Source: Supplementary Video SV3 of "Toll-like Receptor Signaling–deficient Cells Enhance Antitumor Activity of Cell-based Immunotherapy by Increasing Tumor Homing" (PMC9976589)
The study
The authors use mouse mesenchymal stromal cells (MSCs) from abdominal fat as carriers for an oncolytic adenovirus (ICOVIR-5), and compare wild-type carriers with carriers lacking parts of Toll-like receptor signalling as a treatment for tumors in immunocompetent mice.

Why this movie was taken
It is the culture migration assay for MyD88-knockout MSCs infected with the virus (OAd-MSC MyD88−/−). MyD88 is an adaptor used by most Toll-like receptors. The MSCs and CMT64 mouse lung carcinoma cells were seeded in the two wells of an insert; the insert was removed after 24 h, leaving a cell-free gap. In the matching figure for the other genotypes, tumor cells are on the left and MSCs on the right; the same layout is presumed here. Grayscale transmitted-light images, single panel, no fluorescent marker. Coloured dots and lines are manual tracks of individual MSCs (ImageJ), not a stain. The methods state 24 h of monitoring after gap creation; 108 frames, frame interval and scale not given.

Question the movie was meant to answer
How do virus-loaded MyD88-knockout MSCs move when tumor cells lie across a gap, in distance, speed and direction?

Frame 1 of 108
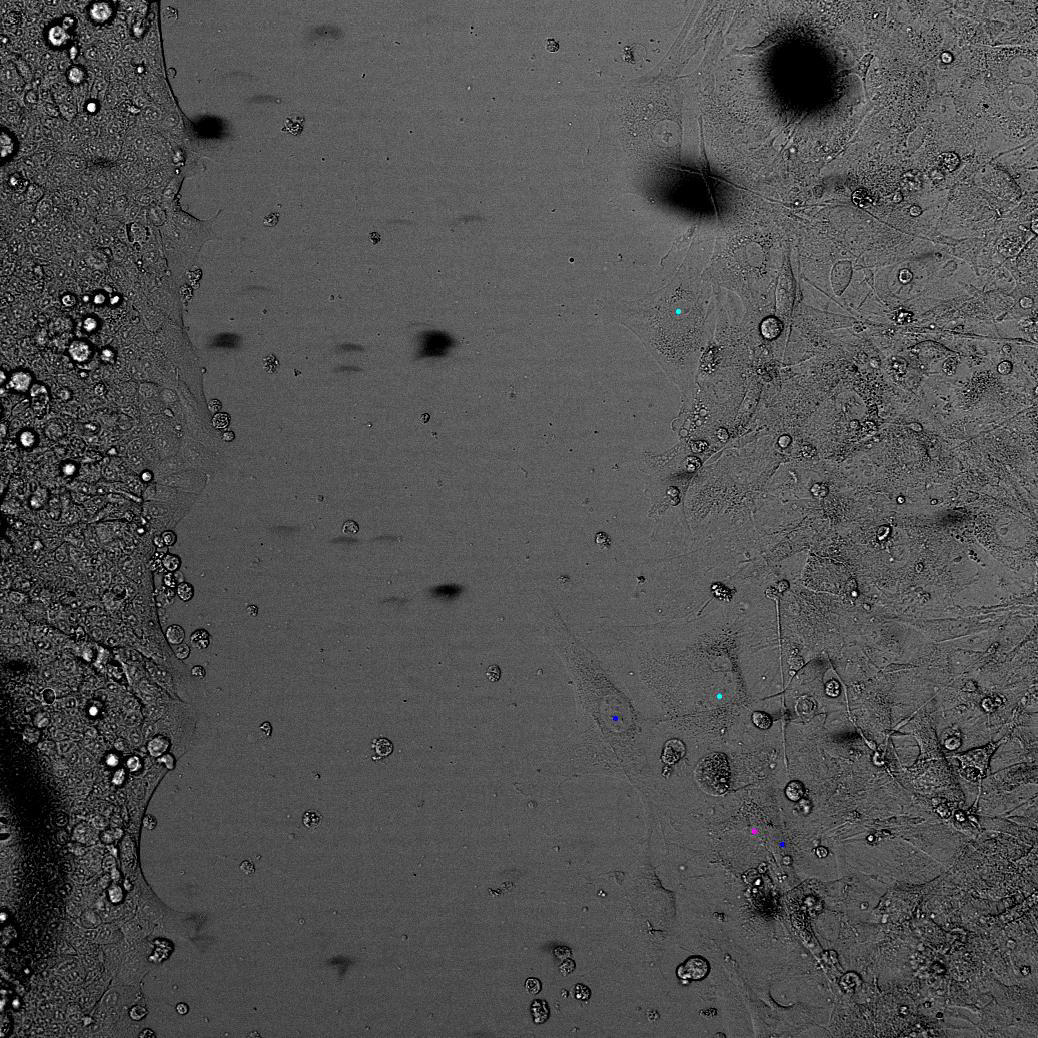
Two populations face each other across bare substrate, and the question is whether the virus carriers will cross toward the tumor. The presumed CMT64 carcinoma cells form a crowded, cohesive epithelial sheet whose margin alternates between smooth concave arcs and thin lamellae spreading into the gap. Opposite them, the MSCs behave as separate mesenchymal cells: broad, very flat, with granular cytoplasm around pale nuclei, fibrous bundles and long processes. MSCs normally crawl by extending actin-driven lamellipodia, gripping through integrins and pulling the rear forward with myosin. A free edge releases them from contact inhibition, and in other systems tumor chemokines and growth factors add direction.

These MSCs carry ICOVIR-5, whose DNA and capsid can trigger innate sensing. Without MyD88, most TLR signaling to NF-κB and cytokines should be lost, while TRIF and cytosolic DNA sensing should remain. The tracks will test how such cells move.

For now the gap is open. Five marked MSCs lie at or near their margin with no path yet; one spindle-shaped cell already points a tapered process obliquely into the gap, so it may be polarized. Rounded bodies on both sides and in the gap are probably detached or dying cells and fragments, but viral killing cannot be inferred from this frame.

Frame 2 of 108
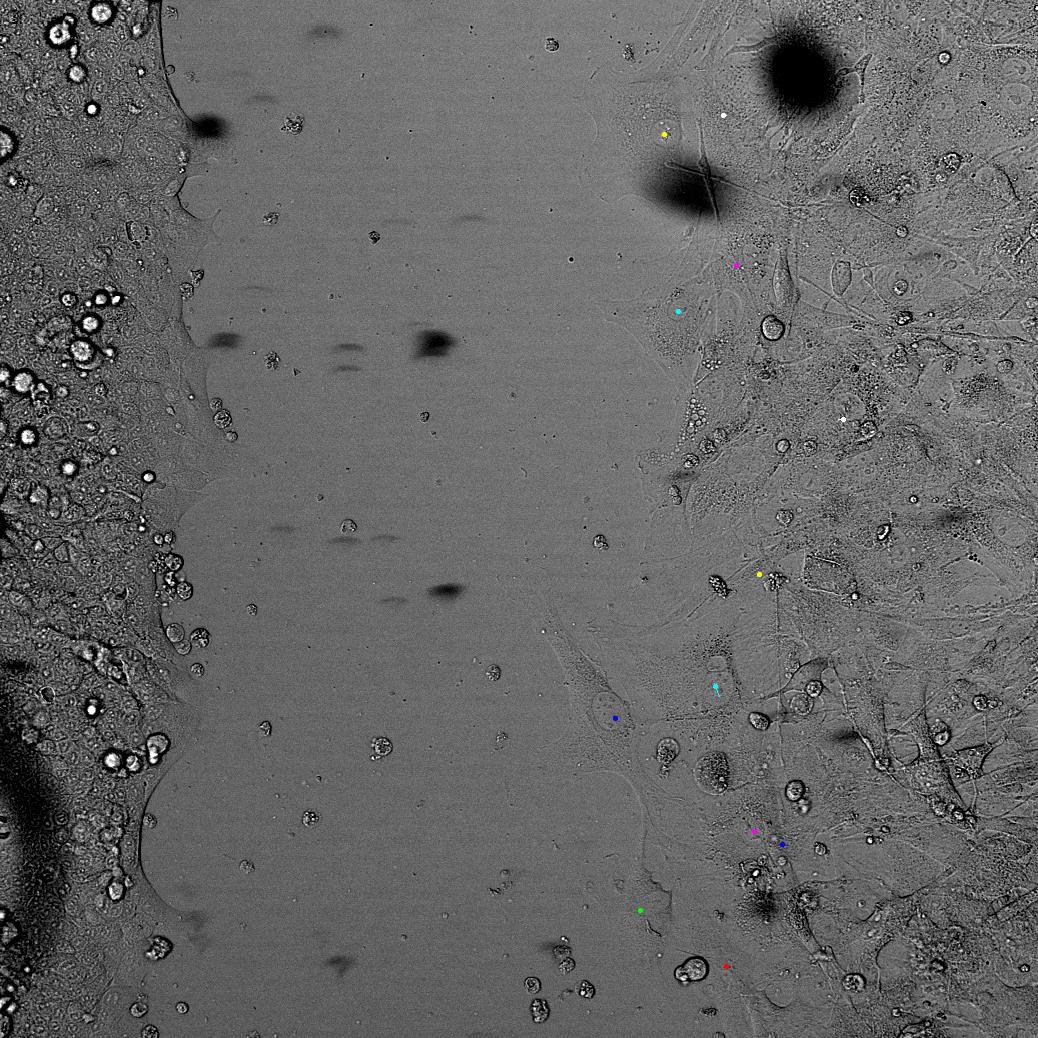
The MSCs start by protruding rather than travelling. At their margin, the spindle-shaped cell keeps its process aimed into the gap and spreads a broader thin veil around its body, while its nucleus shifts only slightly. Further along, one front cell now holds a fine spike over bare substrate, and a lower one has a wider, fan-like front. Some of this may simply be easier to see because the contrast changed. This fits actin pushing the membrane forward and new adhesions forming before myosin pulls the nucleus along.

Only one marked MSC has a visible path, a short step mostly parallel to the margin, so there is no evidence yet of attraction toward the tumor. The additional marks show that more cells are being tracked, not that more have arrived.

The carcinoma sheet stays cohesive. Its thin lamellae extend slightly in places, but its concave arcs barely move; these edges are probably held under tension by actin cables spanning neighboring cells.

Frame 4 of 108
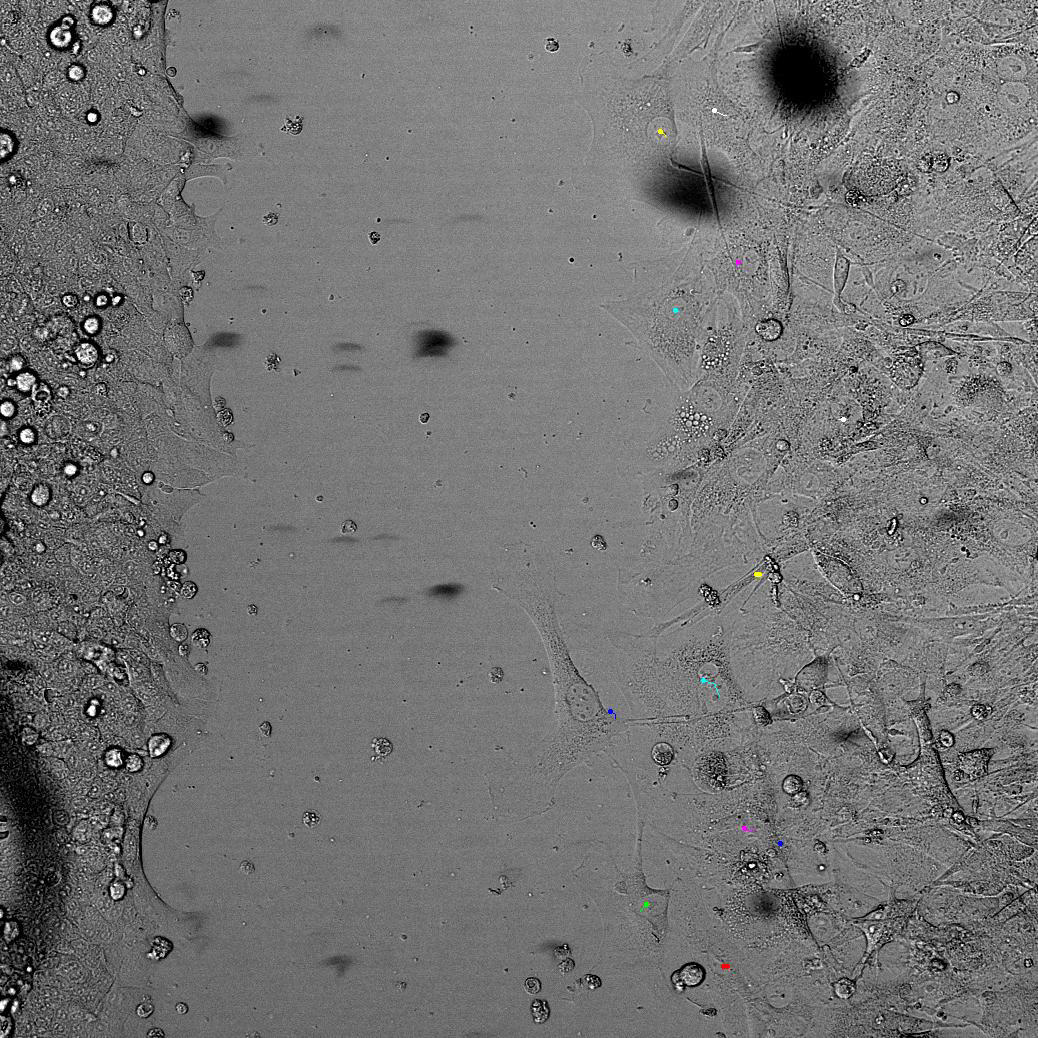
The leading MSC has now gone from protruding to translocating. The spindle-shaped cell pushes its process further into the gap, spreads a second broad veil from its other side, and its nucleus follows. Behind it, a thin, straight strand reaching back toward the MSC layer stands out more clearly, probably a stretched tail whose adhesions have not yet released. Having two fronts suggests that the cell has not settled on a single direction. Its track marker sits near the cell's rear rather than on the nucleus, so the short path understates this advance.

Several neighbours, including cells behind the margin, also make short steps toward the gap. A lower front cell instead draws its body into a compact shape around a long process along the margin, consistent with myosin contraction, and barely moves. Free space alone could explain this early bias, so tumor attraction remains unproven.

The carcinoma sheet only remodels thin lamellae locally; its large concave arc holds.

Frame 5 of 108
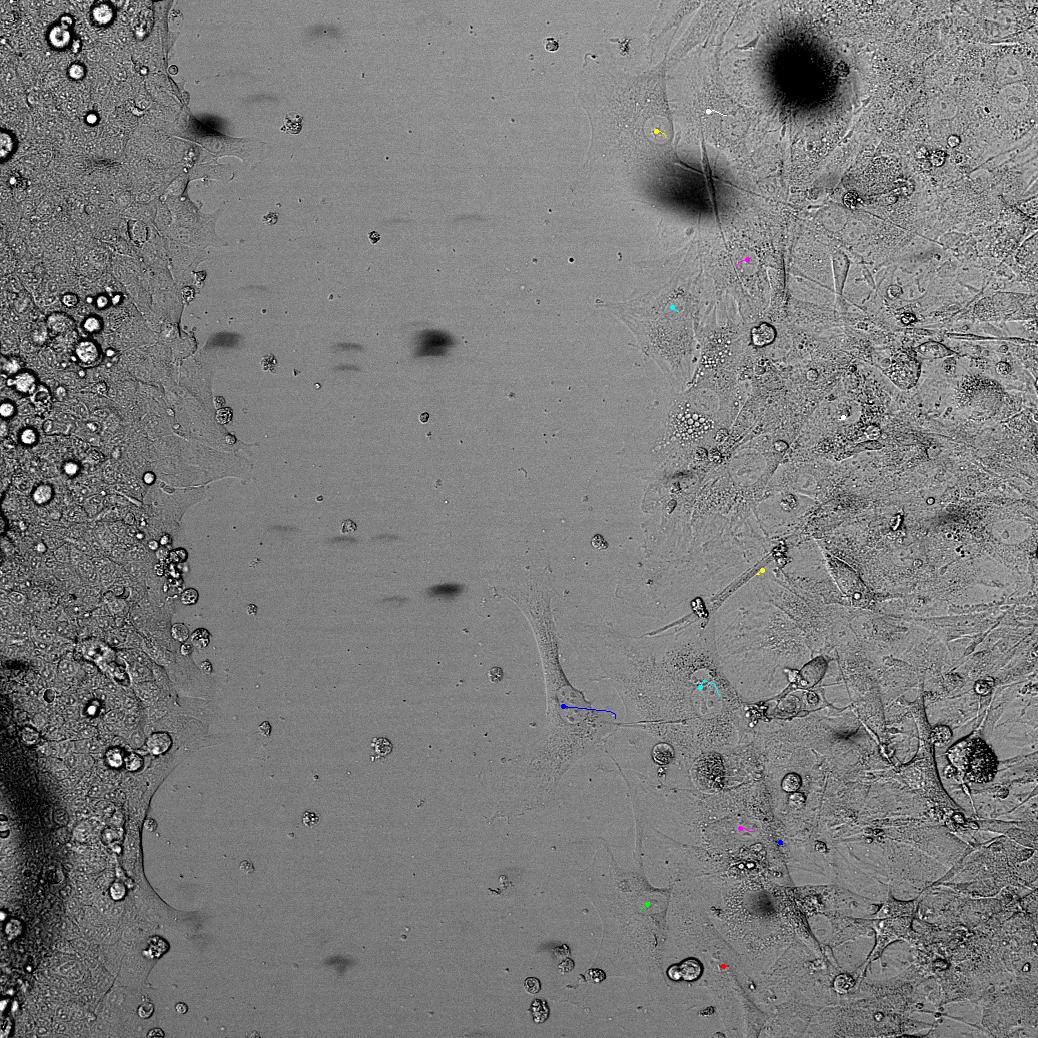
The leading MSC now pulls forward against a rear that still holds. Its nucleus advances a modest step into the gap, while the strand behind it runs on to the edge of the neighboring MSC; this supports the idea of a stretched tail whose adhesions resist myosin tension. The long new track segment overstates the step, because its marker jumped from the cell's rear onto the nucleus. The upper process broadens at its tip with little advance, and the opposite veil persists, so two fronts still compete.

The other marked MSCs move little, and two drift slightly away from the gap, weakening any idea of a uniform pull toward the tumor.

Deep in the MSC layer, a flat angular cell abruptly contracts into a dark, knobbly rounded body, while a rounded cell nearer the margin becomes a cluster of blebs. Both look more like dying than dividing. Lysis by replicating virus is a weak explanation: wild-type mouse fat MSCs did not amplify ICOVIR-5 or show a cytopathic effect in other work (PMC5542197).

The carcinoma's uppermost smooth arc is dissolving as thin lamellae spread from it, while the large lower arc holds.

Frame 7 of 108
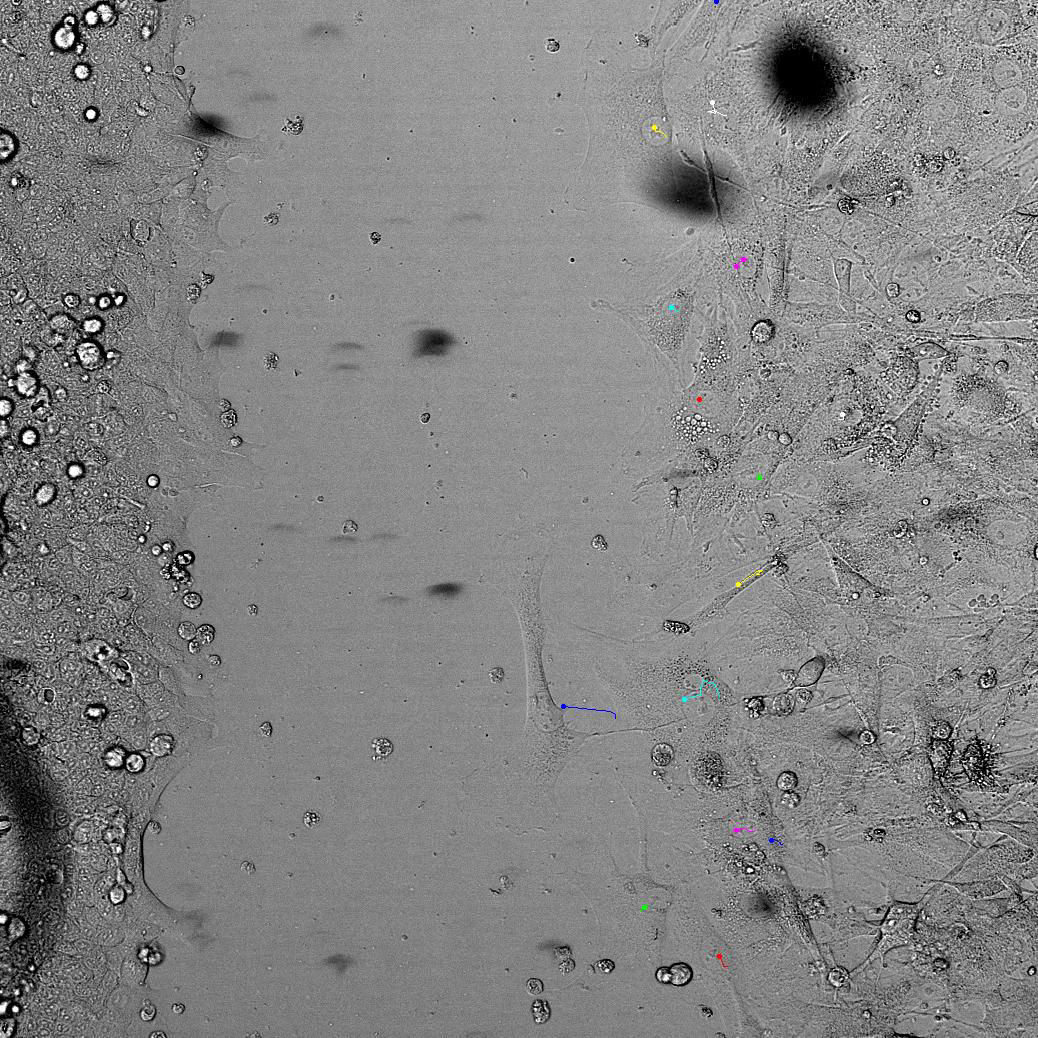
The leading MSC is turning competing protrusions into a broader front. Its edge between the upper process and lower veil advances into the gap, and its nucleus follows while the upper process swings more parallel to the margin. The track marker stays behind the nucleus, so it misses this step. The tail still reaches the neighboring MSC layer, so its rear grip probably still resists the advance.

A spindle-shaped MSC slides lengthwise toward the gap, with a blebbed body carried along at its tip. A front cell higher up narrows around a clearer process, but its nucleus stays put: it is polarizing before traveling.

Deeper in the layer, the knobbly cell throws out a spray of small fragments within one frame and then shrinks to a ragged remnant, and an adjacent elongated cell retracts into a beaded, rounded body. Fragmentation into blebs fits apoptosis or another violent death; infection stress may contribute, but nothing here reports its cause.

The carcinoma's large lower arc still holds.

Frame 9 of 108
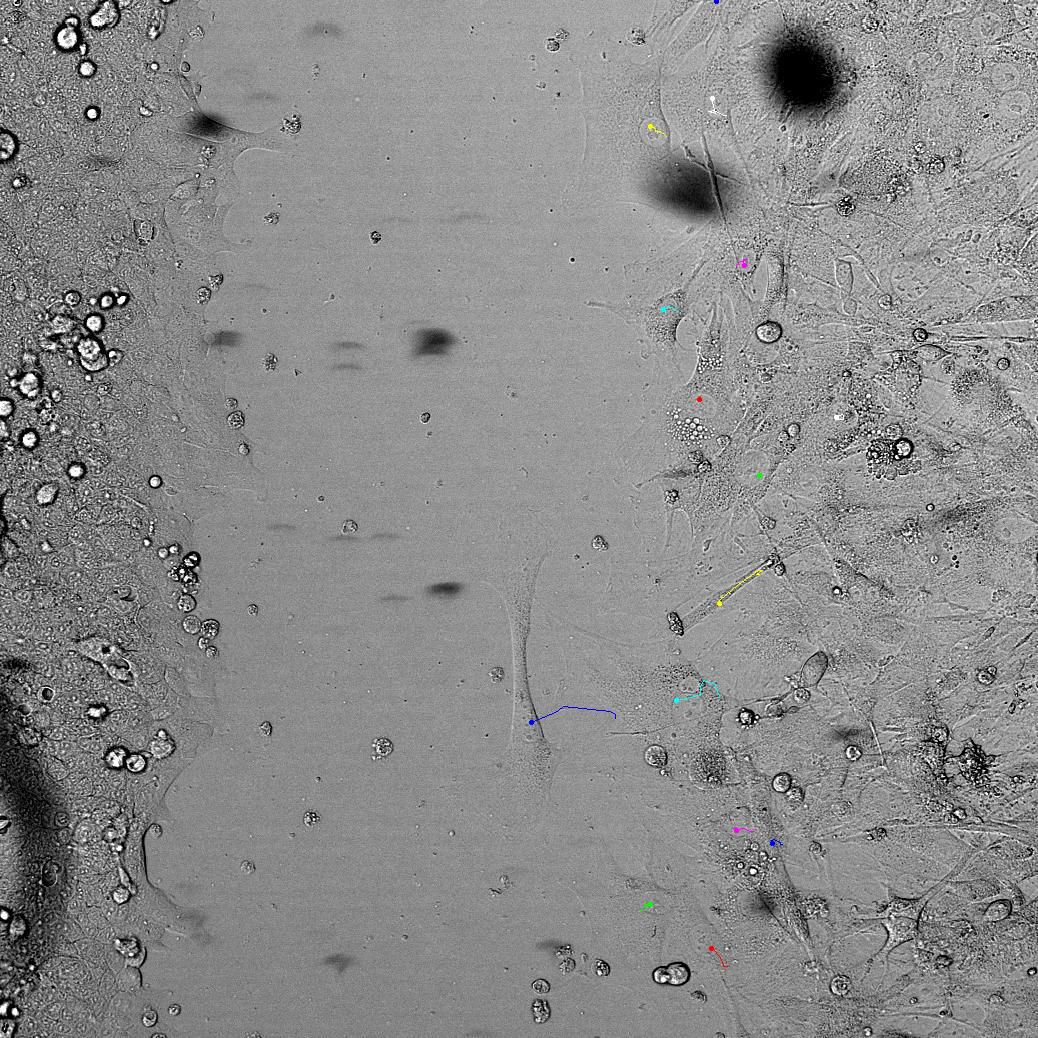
The leading MSC has now let go of its rear. The tail that tied it to the MSC layer parts early in the interval, leaving only a thin strand beside its neighbour, either a torn remnant or the neighbour's own process. The cell then straightens into a long band parallel to the margin. Its front gains little ground, so rear release alone does not bring a surge toward the tumor. The latest track segment partly reflects the marker catching up with the nucleus.

The higher front cell contracts more than it travels: its rear edge hollows inward and its body shifts only slightly toward the gap behind a nearly stationary process, consistent with actomyosin pulling against a front that holds. The spindle cell's nucleus also advances, while the body at its tip merely pivots. Other tracks disagree, some stepping away.

Deeper in the layer, a bead-edged angular MSC collapses abruptly into a blebbed cluster, so carrier loss continues, cause still unresolved. An upper carcinoma lamella lengthens, but the sheet stays cohesive.

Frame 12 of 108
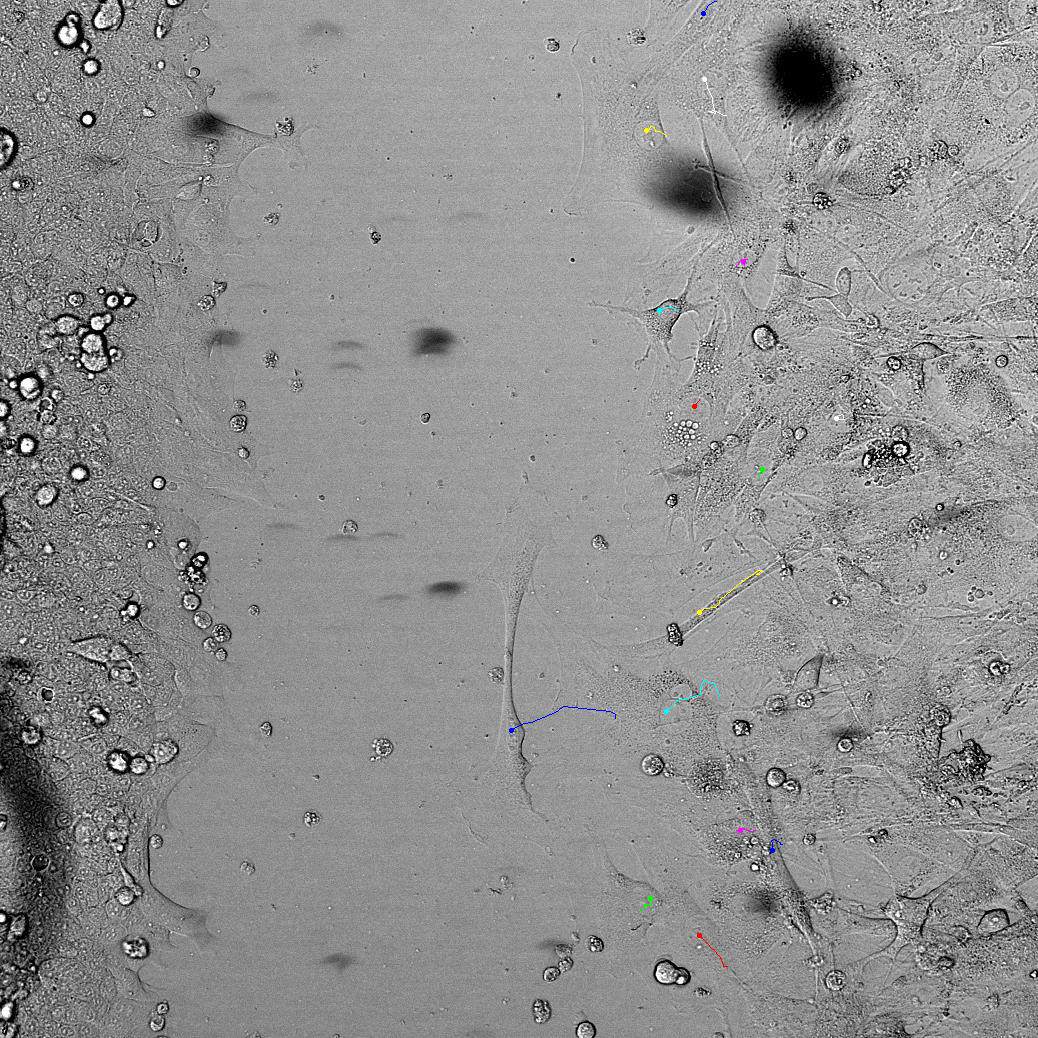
The leading MSC is crawling broadside. It lies nearly parallel to the margin, yet its nucleus makes a modest step toward the tumor. Behind it, the once fan-shaped lower part narrows to a dark, scalloped rear edge, while a faint veil spreads on the gap-facing side. Myosin is probably peeling that trailing edge off uneven adhesions as actin pushes the front. Its upper process also widens, so the cell still spends effort along the margin.

The higher front MSC stalls: its body keeps shrinking between several drawn-out arms and its nucleus hardly moves, probably because opposing adhesions hold it. The spindle MSC keeps sliding its nucleus toward a nearly fixed tip. Below, a front cell raises a pointed protrusion with little net travel.

Other tracks mix gapward steps with small backward ones, so no shared attraction shows. The carcinoma sheet stays cohesive but is not still: lamellae push its upper margin a little further into the gap, while its folded lower rim relaxes into a smoother concave edge.

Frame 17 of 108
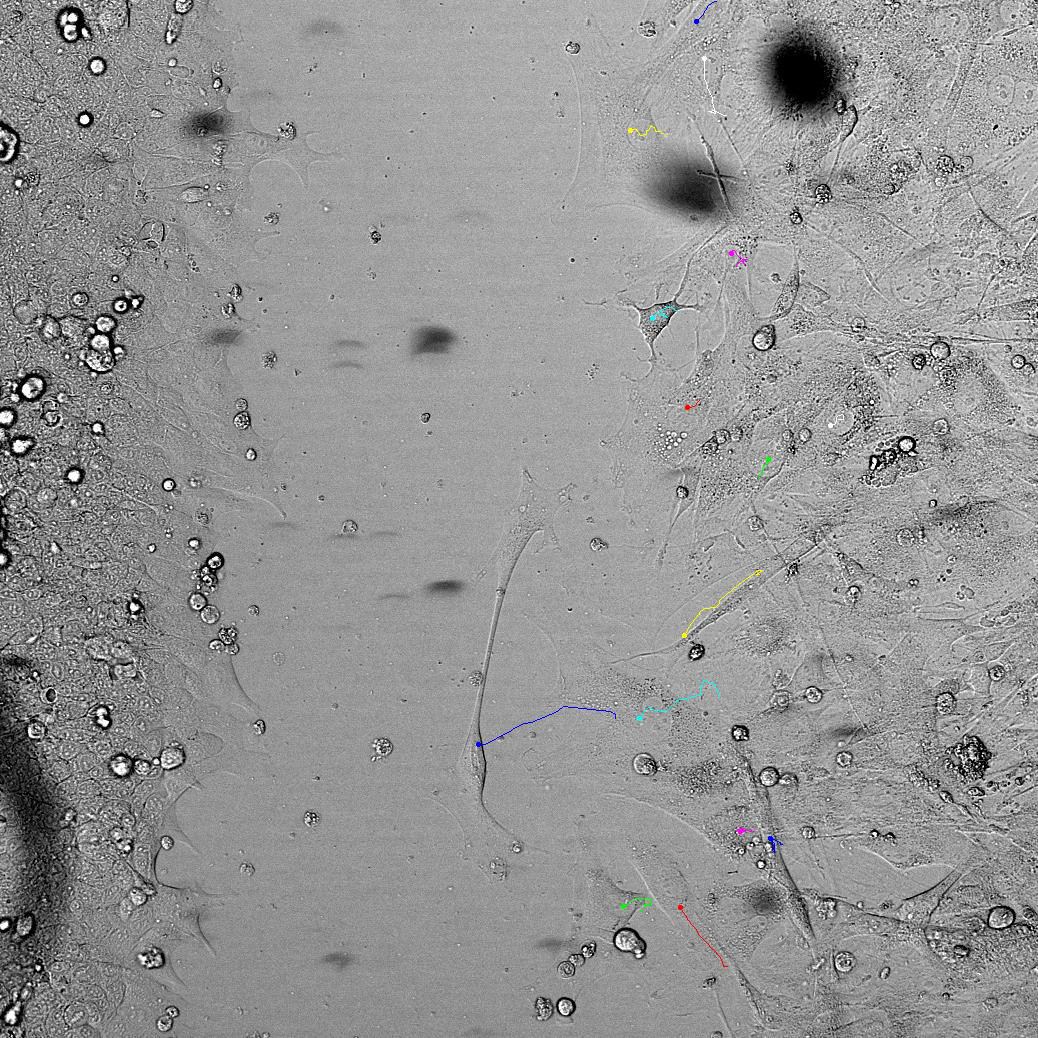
The leading MSC is now crossing the gap with its middle ahead of its ends. Its nucleus makes an uneven, slowing advance toward the tumor beside a spreading lower veil, while the lower tail trails behind and the upper lobe lags, drawing the link between the two lobes into a thread. The ends probably remain adhesive while the nuclear region is pulled forward: net progress without a single stable front.

The spindle MSC slides on and reaches out a longer process, leaving behind the blebbed body once at its tip, which was therefore probably separate debris or a dead neighbour. Two lower front cells also advance gapward, but the many-armed cell barely moves and some cells step along or away from the margin. Front cells thus show the clearer bias, which open space alone could explain.

The carcinoma sheet is already closing the gap from its own side. Its margin has gained nearly a tenth of the original gap width since the start, most of it along the upper half, where thin lamellae have replaced the smooth arc; pointed lamellae now also break the large lower arc into smaller ones. Local protrusion is probably overcoming edge tension, while the sheet remains cohesive.

